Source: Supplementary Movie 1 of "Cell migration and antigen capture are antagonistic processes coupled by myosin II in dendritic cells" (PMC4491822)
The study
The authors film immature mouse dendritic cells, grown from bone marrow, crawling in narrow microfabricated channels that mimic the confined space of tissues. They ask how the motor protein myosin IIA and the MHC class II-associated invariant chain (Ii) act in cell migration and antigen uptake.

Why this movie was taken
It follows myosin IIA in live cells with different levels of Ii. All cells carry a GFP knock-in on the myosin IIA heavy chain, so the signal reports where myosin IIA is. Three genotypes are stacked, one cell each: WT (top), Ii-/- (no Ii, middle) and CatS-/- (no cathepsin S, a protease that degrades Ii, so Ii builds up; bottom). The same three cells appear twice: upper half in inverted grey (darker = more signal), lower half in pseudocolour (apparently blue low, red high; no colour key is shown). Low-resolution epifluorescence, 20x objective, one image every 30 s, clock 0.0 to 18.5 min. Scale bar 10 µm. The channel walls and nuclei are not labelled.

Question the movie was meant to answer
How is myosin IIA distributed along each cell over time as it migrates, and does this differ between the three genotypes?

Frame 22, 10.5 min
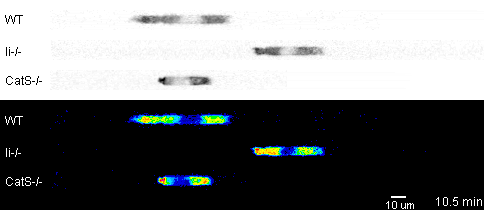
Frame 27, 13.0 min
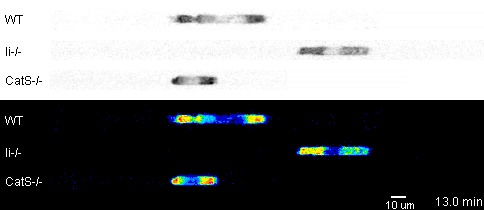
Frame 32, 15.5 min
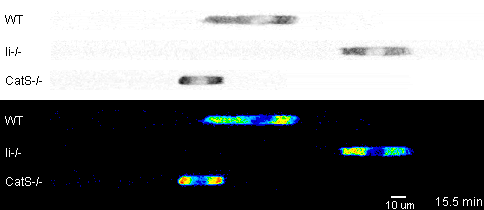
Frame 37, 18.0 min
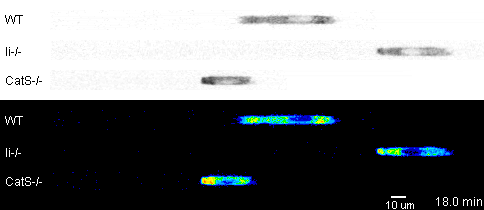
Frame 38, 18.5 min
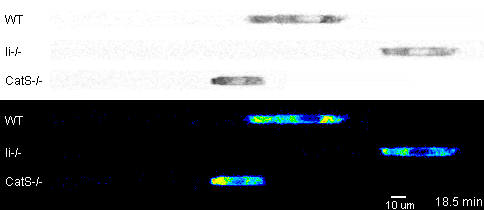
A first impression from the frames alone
The rear gains myosin IIA for minutes before the stalled cell accelerates. Seen: from about 13 to 16 min the cell creeps at near constant length (about 31-32 µm). Its rear pool grows from a small focus to a broad cap and overtakes the front tip. Only at 16.5-17.0 min does a myosin-poor tip push out, the front thin and the speed rise. Inference: the front-rear balance of contractility crosses a threshold, so restart would be a delayed switch and not a simple consequence of movement. The constant length argues against compression, and the steady total signal argues against brightening.

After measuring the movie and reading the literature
Rear motor build-up before one cell's restart
In one of three restarts filmed (three events in two cells), a slowed dendritic cell raised the share of the motor protein myosin at its rear for about three minutes before speeding up, but the other two restarts did not show this, so the proposed trigger is not supported.

First, what is missing: no perturbation, nuclear label or volume marker exists for these restarts, and no other movie shows a usable one. Cause is therefore untested, and the repeat test inside the movie came out against the claim: rear-first in 1 of 3 restarts, from two cells.

Dendritic cells in narrow channels slow when myosin IIA gathers at the front and move fast when it sits at the rear. The reader proposed that the CatS-/- cell fills its rear until a threshold is crossed.

The pattern is there. From 12.5 to 16.5 min the cell stays 31.4-32.2 µm long with steady total signal. Rear-third density rises from 1.03 to 1.20 by 16 min, passing the front, which falls to about 0.9 by 18 min. Rear gain leads speed gain by 3.0-3.75 min in three fitting windows, all excluding zero. But about half of the gain in signal share behind the dim nuclear gap comes with a longer rear compartment, and its linear and central-row densities do not rise significantly over 13-16 min. The front also declines slowly during this time, so this is redistribution, not rear gain alone.

The other restarts disagree. In the CatS-/- first restart rear and front timings both overlap the speed-up; in WT the front leads by 0.75-1.0 min and the rear, by best estimate, follows by about 2. Loss of front myosin accompanies all three, but clearly leads in only one. The rear/front ratio at speed-up differs between events, so there is no common threshold. Against my reading stand the resolved second event, a small rear-share rise in the first, a broad rear-leading correlation in the CatS-/- trace, and the fact that the WT cell restarts from backward motion.

The paper's 20-cell cross-correlation peaks near zero lag at both ends, and its example stall ends without prior rear gain, although an earlier event hints at a short lead. Blocking front myosin speeds enriched cells, whereas Calyculin A at the rear has no effect.

Rear-first starts are known in repelled Dictyostelium, within seconds. What is left as new is one event. I judge it a variable-timing instance of the paper's front-rear balance, at low interest.

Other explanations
1. Threshold switch set by rear gain (about 8%). For: 1 of 3 events; at ratio about 1.0 this cell moves 2.5-3.5 µm/min at 15.5-16.0 min versus about 7.5 in cruising at 6-9.5 min. Against: 2 of 3 events, no common ratio, gradual speed-up, and published Fig. 1a,c where the rear stays flat or falls through a 5 min stall and rises with speed. Calyculin A at the rear had no effect on speed.
2. Shape change or nucleus shift gives much of the rear gain (about 12% as the whole cause; a likely contributor). For: compartment lengthening and tail rounding, weak central-row rise. Against: rear-third area-normalised density rises 15% over 12-16 min.
3. Front release as sole trigger (about 10%). For: front loss accompanies speed-up in 3 of 3, and front para-nitroblebbistatin speeds cells with front myosin. Against: the lead is resolved in 1 of 3 only, and loss could follow from movement.
4. Focus, thickness or bleaching artefact (about 5%). Against: stable total and opposite trends at the two ends. Local thickness cannot be excluded in epifluorescence.

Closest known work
Nearest: PMC4491822 (source, opened). Same cells, same front, rear and speed measurements, and the same front-rear balance. Left as new: one CatS-/- restart with a 3-4 min rear lead.
PMC5863766 (opened): Dictyostelium repelled by 8CPT accumulate rear myosin II 2-4 s before rear retraction, which requires it; in cAMP the myosin bias follows movement. Same idea of rear-first versus front-first starts; differs in organism, cue and time scale.
PMC8487646 (opened): Rab7b links TRPML1 to rear myosin II activation and fast dendritic cell migration after maturation; fixed distributions, no restart timing.
PMC8595366 (not opened; abstract opening): rear myosin II limits reorientation of channel-confined neutrophil-like cells; a lead only.

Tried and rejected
First segmentation split WT and Ii-/- cells at the dim nucleus; replaced by gap-bridging masks. First saturation count used the wrong rows; superseded by a check. Search for a common rear/front threshold failed. Ratio onset depends on fitting window (14.75 versus 12.0 min) and was dropped. My earlier wording that front loss leads or matches in all restarts was narrowed: resolved lead 1 of 3, ranges spanning zero in 2 of 3. Ii-/- has no stall and loses about 30% of signal. s5 gives no restart and its Ii-/- outline failed. Single-cell cross-correlations are descriptive only.

